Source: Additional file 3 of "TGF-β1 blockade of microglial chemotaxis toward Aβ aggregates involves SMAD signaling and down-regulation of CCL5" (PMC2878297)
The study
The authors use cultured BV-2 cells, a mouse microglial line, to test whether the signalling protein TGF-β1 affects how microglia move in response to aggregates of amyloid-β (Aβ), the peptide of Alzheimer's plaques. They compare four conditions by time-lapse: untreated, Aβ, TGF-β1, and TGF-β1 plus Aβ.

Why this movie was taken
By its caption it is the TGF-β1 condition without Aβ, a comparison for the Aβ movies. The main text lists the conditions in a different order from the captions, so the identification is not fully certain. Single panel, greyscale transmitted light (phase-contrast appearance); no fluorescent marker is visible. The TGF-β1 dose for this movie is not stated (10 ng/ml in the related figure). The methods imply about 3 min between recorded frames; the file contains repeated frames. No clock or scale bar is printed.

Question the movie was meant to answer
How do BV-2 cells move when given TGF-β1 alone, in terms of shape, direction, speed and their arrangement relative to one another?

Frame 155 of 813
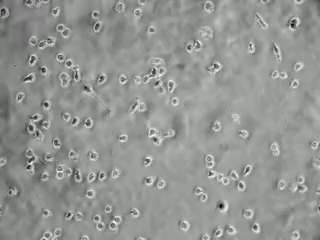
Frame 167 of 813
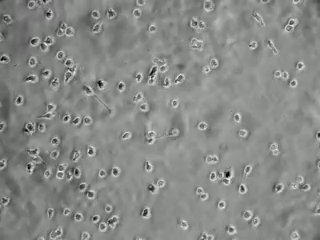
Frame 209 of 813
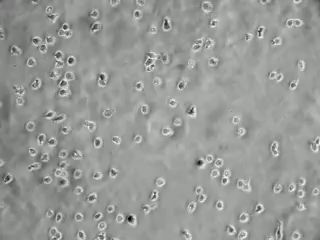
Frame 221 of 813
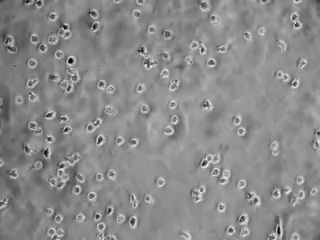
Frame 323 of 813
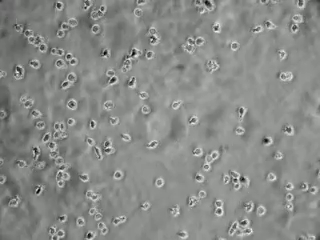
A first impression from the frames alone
A close pair may have become one unusually large, granular, stationary body, possibly a fused or multinucleated cell. Seen: two cells lie close together at nearly this site in the sampled frames from about 116 to 278. From 323 to 371 one broad body occupies it. From about 417 a single large, granular, lobed outline is there in most frames and is still present at 811. Passing cells climb onto it and leave, but it stays large and does not clearly divide. The notes leave its nature open and do not trace it to the earlier pair. Established: cells of the macrophage lineage can fuse or engulf one another, and failed cytokinesis gives large binucleate cells. Inference: fusion, engulfment, cytokinesis failure or a very stable flattened doublet are all possible, and the contact sheets cannot prove that the pair is the source.

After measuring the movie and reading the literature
Three microglia merge into one lasting, stationary body
In one movie of cultured mouse microglia labelled as given TGF-β1, three touching cells (one event) collapse into a single granular outline about twice a normal cell's size that stays put for hours, but the images cannot show whether they fused, because another cell later disappears into the same outline and a cell comes out again.

What cannot be decided comes first: nothing in this movie labels membranes or nuclei, so fusion is untested. What is seen is one body, in one of four movies.

The first reader saw a close pair give way to one broad body. In every unique recording the pair is at this site from the start. A third cell crawls in at frames 225-261, and three rings are countable at 267-285. They collapse into one compact outline by 311-317. Within 32 px only the group and one separate cell are found in each recording from 285 to 325, so no cell was seen to leave. The outline then measures about two cells: 134 px against 74 px for compact neighbours at 396-512, and 168 against 71 px at the end. A fixed window there is occupied in 139 of 140 recordings from frame 397 on. It is the longest-lasting large object in this movie: 81 recordings in one run, against 18 for the next elsewhere. Its lack of movement is only moderately stronger than that of slow single cells.

Does this mean fusion? The movie supplies a control, once. At 513-519 another cell crawls onto the body. At 537-541 there is a single object of 123-125 px, against 140 px before the visitor came. A lobe then protrudes, retracts, and at 573-579 a whole cell leaves. Whether it is the same individual is unknown. Either way, a cell can disappear here for several recordings, so lost boundaries and small area do not distinguish fusion from stacking. Paired rings or lobes also return at 349-371, 499-511 and 671-717, which counts against one fused cell.

Against simple stacking, other groups behave differently. A neighbour pair keeps two clean rings, and pairs elsewhere merge only briefly. None of ten long-lasting candidates in the other three movies did the same, though this was not exhaustive. The untreated movie does contain a large, mobile granular cell, so size alone is not remarkable.

My judgement: persistent stack 50%, fusion 25%, engulfment 15%, enlarged or failed-division cell 7%, artefact 3%. Nothing links it to TGF-β1.

The paper's text and five figures do not mention or plot it. Spontaneous giant-cell formation by cultured microglia is already known, as PMC1808448 states, and microglial cannibalism has been filmed in zebrafish. Even the strongest reading is a new case of a known kind. The firmest lesson is cautionary: in this low-resolution phase imaging a cell can vanish into another outline and a cell can later emerge.

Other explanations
1) Cell-cell fusion to a bi- or trinucleate cell, about 25%. For: three in, none out, lasting outline, 1 of 1 body. Against: lobes return; hidden visitor; nuclei invisible. Deciding test (nuclear stain, two-colour mixing) cannot be run.
2) Engulfment of a live or dead cell, about 15%. For: a quarter less area than the trio, bright granule at 311-317, granular interior at 403-425. Against: no blebbing or death seen beforehand; area later rises (134 to 168 px) rather than falls.
3) A flattened or enlarged cell (including failed cytokinesis), about 7%. For: one round centre at 493-495 then two lobes at 499-511; large single granular cells exist untreated. Against: three cells precede it and no exit was found during the collapse; no mitotic plate is resolvable.
4) Artefact, about 3%. Against: drift at most about 2 px, shape changes at each recording, body traced to moving cells.

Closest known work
Nearest opened: PMC1808448 (passages): microglia fuse into multinucleated giant cells in SOD1-G93A rats; it states these 'can form spontaneously in vitro using cultured microglia from a variety of species' (citing Lee 1993, Suzumura 1999, Tambuyzer 2005, Hassan 1991, not opened). Same: microglia merging. Differs: fixed, stained tissue with nuclei seen; no live BV-2. What is left as new: only the live sequence of three BV-2 cells collapsing into one lasting outline, with fusion unproved.
PMC11524473 (passages opened): zebrafish microglia cannibalise microglial debris, live and labelled. Differs: in vivo, dead cells.
PMC9035892 (passages opened): giant-cell review; the passages found did not concern microglia.
PMC4751386 (listing only): osteoclast polyploidy by fusion and incomplete cytokinesis. PMC5505699 (listing only): mitotic entosis in epithelial cells.
Searches found no live record of BV-2 merging under TGF-β1; open titles and abstracts only.

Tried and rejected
Repeated frames, drift and focus as causes: rejected. Unseen exit during the collapse: none by eye or by segmentation. Projected area as a fusion test: rejected, since a hidden visitor adds none. Adaptive-tracker occupancy (98.6%): dropped because the tracker picks the object nearest the site; replaced by a fixed window. Dark interior patches at 427-437 and 447-469 as an engulfed body: unreliable, singles also darken and lighten. TGF-β1 effect: not testable with one body; the movie's condition is itself not fully certain. Persistence survey: thresholds differ between movies, so used only to pick candidates, then inspected by eye.

